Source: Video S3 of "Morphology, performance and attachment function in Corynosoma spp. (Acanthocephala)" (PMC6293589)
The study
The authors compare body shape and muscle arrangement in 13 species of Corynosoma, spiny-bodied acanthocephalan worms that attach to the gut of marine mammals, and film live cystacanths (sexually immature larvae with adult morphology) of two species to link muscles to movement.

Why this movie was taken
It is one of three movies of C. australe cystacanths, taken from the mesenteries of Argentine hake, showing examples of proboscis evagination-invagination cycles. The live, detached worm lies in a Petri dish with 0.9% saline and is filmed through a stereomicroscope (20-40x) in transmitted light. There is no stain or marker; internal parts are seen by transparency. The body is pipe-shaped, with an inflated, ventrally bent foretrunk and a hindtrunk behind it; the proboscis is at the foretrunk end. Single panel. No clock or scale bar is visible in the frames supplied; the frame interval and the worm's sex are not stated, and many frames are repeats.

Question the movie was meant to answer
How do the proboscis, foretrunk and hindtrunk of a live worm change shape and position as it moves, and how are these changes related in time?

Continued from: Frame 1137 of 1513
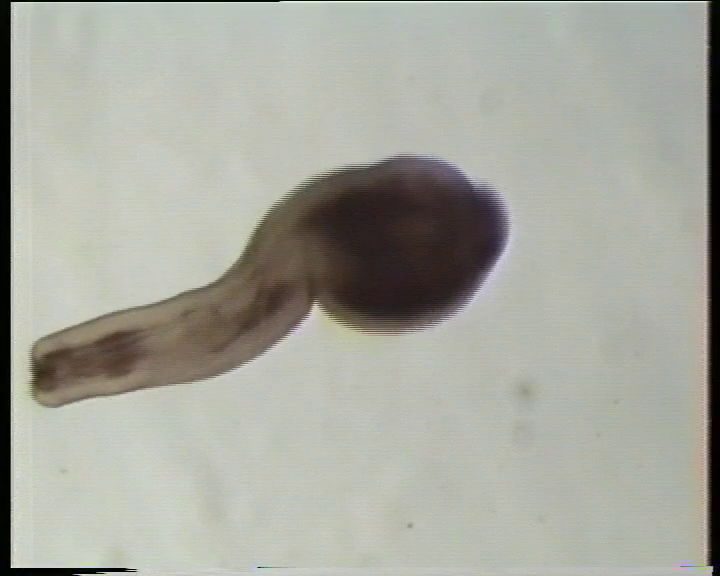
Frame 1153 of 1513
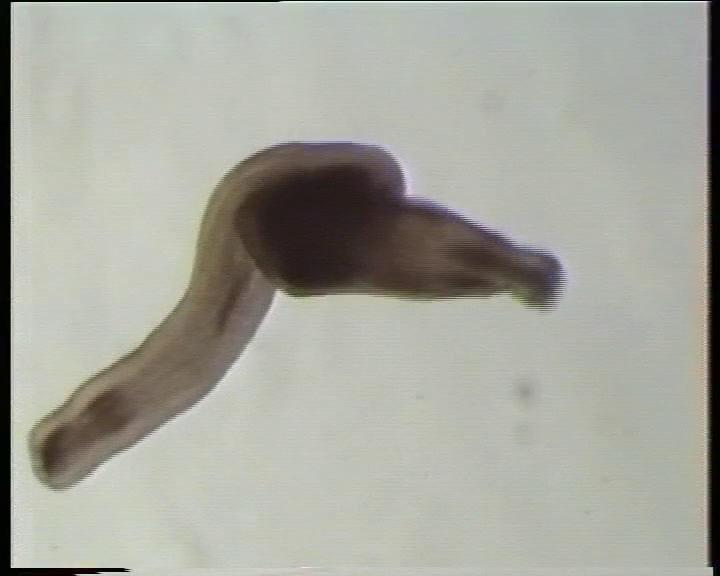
The worm's fifth eversion is now under way, neck first, and the dark knob I left uncertain proves to be the neck rather than a wrinkle: it grows smoothly into a long cone, and only at the end does a short proboscis with a dark, blurred tip emerge from its apex. The neck is largely extended before the proboscis rolls out, as in the third and fourth eversions. Its dark lining pales, leaving dark bands that converge on the proboscis base, probably inverted wall and retractors still inside.

As the cone lengthens, the foretrunk ball shrinks to a rounded shoulder beside the neck, on the side away from the cleft, so foretrunk wall and fluid are probably being shifted into the neck. The dark contents pull clear of the shoulder, widening its pale rim. The hindtrunk bends more steeply at the junction and the neck tilts toward the cleft side, so ventral flexion continues during the thrust. Much of the later whole-body shift could be dish movement, since hindtrunk tip and bend move together.

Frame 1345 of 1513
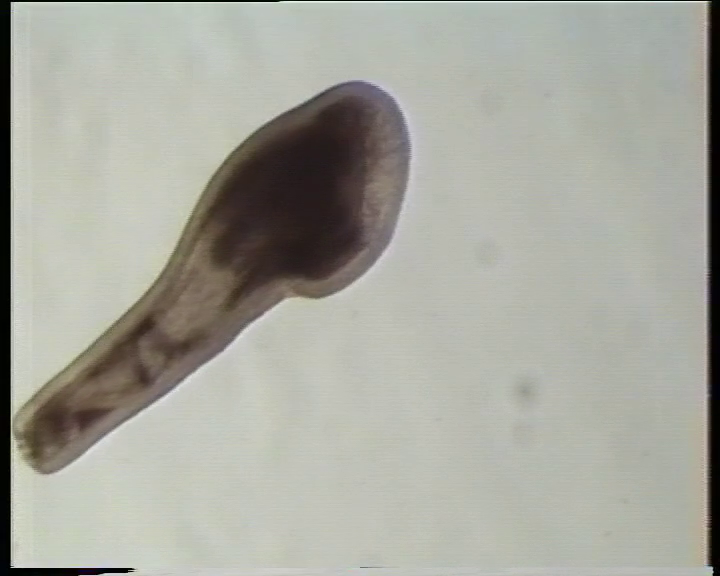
The worm completes its fifth eversion, straightens its trunk, then withdraws and begins reloading. The proboscis first lengthens into a pale, hooked, square-ended cylinder while the trunk is still sharply bent. As it does, the foretrunk shoulder flattens into the neck's outline, supporting a forward shift of wall and fluid. The bend then opens with the hooks still out, as in each earlier cycle, and the foretrunk front flattens into a disc around the neck, with strands fanning behind it.

The neck sinks in next, for the fourth time ahead of the proboscis, which swings sharply toward the cleft side, to about 120° off the hindtrunk's line, and then back. A pale rounded body, probably the receptacle's rear, appears at the junction and the hindtrunk's dark streak breaks into a meshwork, probably as retractors pull the receptacle back. A dark patch then forms at the proboscis tip and deepens into a core as it shortens to a stub and disappears: the tip again inverts after the neck is in.

The foretrunk finally swells into a smooth bulb. Its pale front pocket broadens and a shallow notch forms at the junction, perhaps renewed flexion; no hooks are out. The small dark fringe at the hindtrunk tip may be genital spines, present in both sexes of this species (PMC5628790).

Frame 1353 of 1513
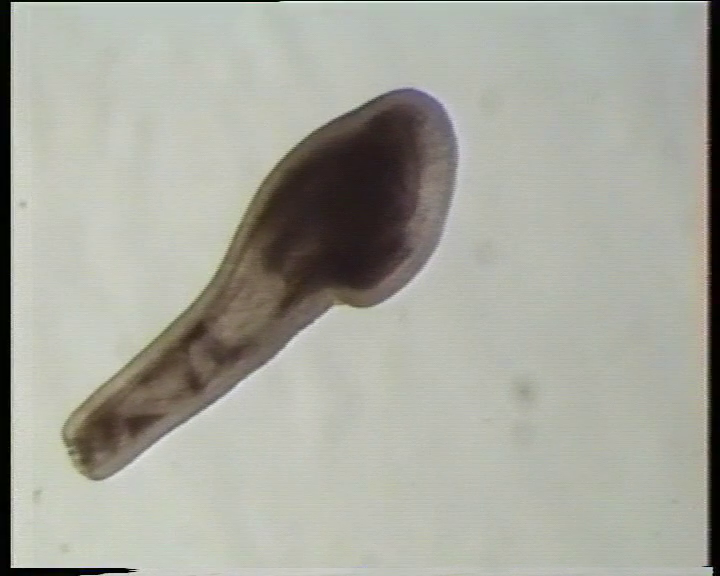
The worm stays in its reloading phase, with the proboscis withdrawn and the foretrunk inflated. The clearest internal change is at the front, where the dark contents spread a little toward the wall and gain a sharper edge, narrowing the pale pocket while the foretrunk outline barely changes. This is probably the start of the pocket closure that preceded the fourth and fifth eversions, with lemnisci or other tissue moving into the fluid space, though a slight roll could produce it too.

The junction notch, the pale receptacle-like body and the hindtrunk meshwork keep nearly the same arrangement, so neither stronger ventral flexion nor a forward thrust of the receptacle is evident. The whole worm's shift is dish repositioning, since specks in the saline travel with it; the hindtrunk itself is not crawling or contracting noticeably.

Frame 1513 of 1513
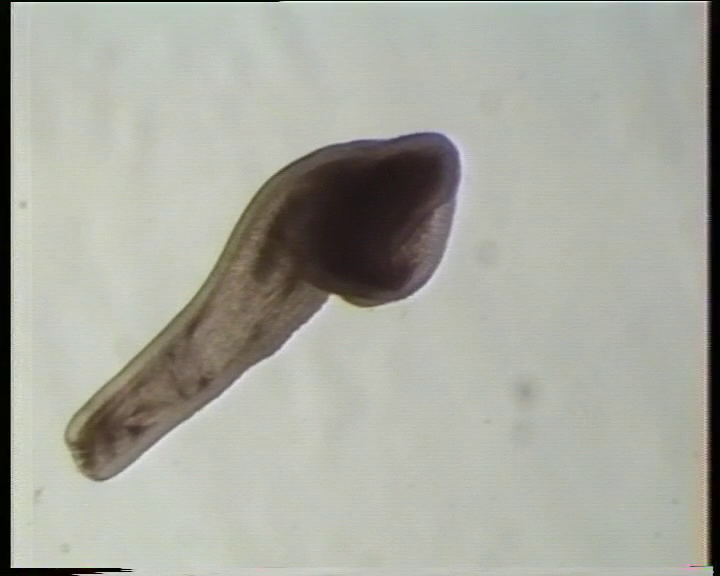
The worm keeps reshaping its foretrunk without everting its proboscis again, so the movie ends in a sixth reloading phase with no hooks out. The front pocket first stays wide, even broadening a little as the junction notch deepens, so the slight narrowing I noted last was not yet its closure. The foretrunk then rounds and bends toward the cleft side while the dark contents fill it, leaving only a small pale corner, and the notch briefly smooths out.

Instead of thrusting, the worm draws the foretrunk into a blunt point packed with dark tissue; the notch returns and a strand-crossed pocket partly reopens below the point. Pocket closure is therefore not enough to trigger eversion. Uneven contraction of foretrunk muscles probably moves fluid and contents, though rotation may contribute.

Behind the junction, the pale body loses its outline and lengthwise strands show, perhaps as the receptacle shifts. The hindtrunk tip and nearby specks stay put, so this reshaping is active.

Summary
The worm repeatedly deploys and withdraws a hooked proboscis by coordinating its neck, foretrunk and hindtrunk. In acanthocephalans generally, receptacle contraction everts the proboscis hydraulically and retractors withdraw it; transparency here does not reveal pressure or individual muscles. Frames appear evenly spaced, so frame counts give relative durations, but the interval in seconds is unknown.

Hooks are out from about 199 to 373, 412 to 595, 650 to 808, 903 to 1036 and 1153 to 1288: five cycles, starting 210-255 frames apart. Each time, the foretrunk is reshaped and bent before or during the thrust. A sixth reshaping ends without eversion (1513). During these pauses, dark contents, probably including lemnisci and receptacle, shift through the foretrunk.

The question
Largely answered for shape and order. The foretrunk rounds and folds while the proboscis is in; bending can continue during the thrust (1153). In cycle one hooks emerge through a short collar (199); later a dark-cored neck leads, clearest in cycles three to five (637-657, 886-907, 1138-1153). This cone probably includes spiny anterior foretrunk. The trunk bend opens with hooks out in every cycle, although the disc stays oblique in two and three. The neck then sinks before the proboscis in cycles two to five. The proboscis tip inverts in every cycle, seen as a deepening dark core (352, 577, 790, 1021, 1273). The hindtrunk mainly bends near the junction. The cleft changes sides between 1042 and 1129 as the foretrunk passes through a symmetrical view, probably a body roll, so all five bends could be toward the same, presumably ventral, side. Muscle actions remain unresolved.

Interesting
1. The neck leads both ways in most cycles, emerging before the proboscis and withdrawing before it. Separately controlled neck retractors could let the worm pull its foretrunk against the gut while the hooks still hold. I am confident of the order, but only moderately of this cause. Cutting or locally stimulating neck muscles, or filming worms attached to gut tissue, would test it.

2. As the neck sinks in cycles two to five, the still-everted proboscis swings by roughly 25-75° toward the cleft side (505-520, 760, 991, 1258), then partly back before its tip inverts. In a host this could drive hooks into the tissue or draw it toward the foretrunk spines. I am fairly confident of the swing, though angles are projections; its function is a guess. Two-view filming of attached worms would test it.

3. The pauses with hooks in lengthen: about 40, 55, 95 and 115 frames, then more than 220 without a new eversion, although the foretrunk fills and bends again. Fatigue, changing conditions in saline, or a separate trigger for receptacle contraction could explain this. Confidence is low with one worm. Longer recordings with touch stimulation and pressure measurement would help separate these.

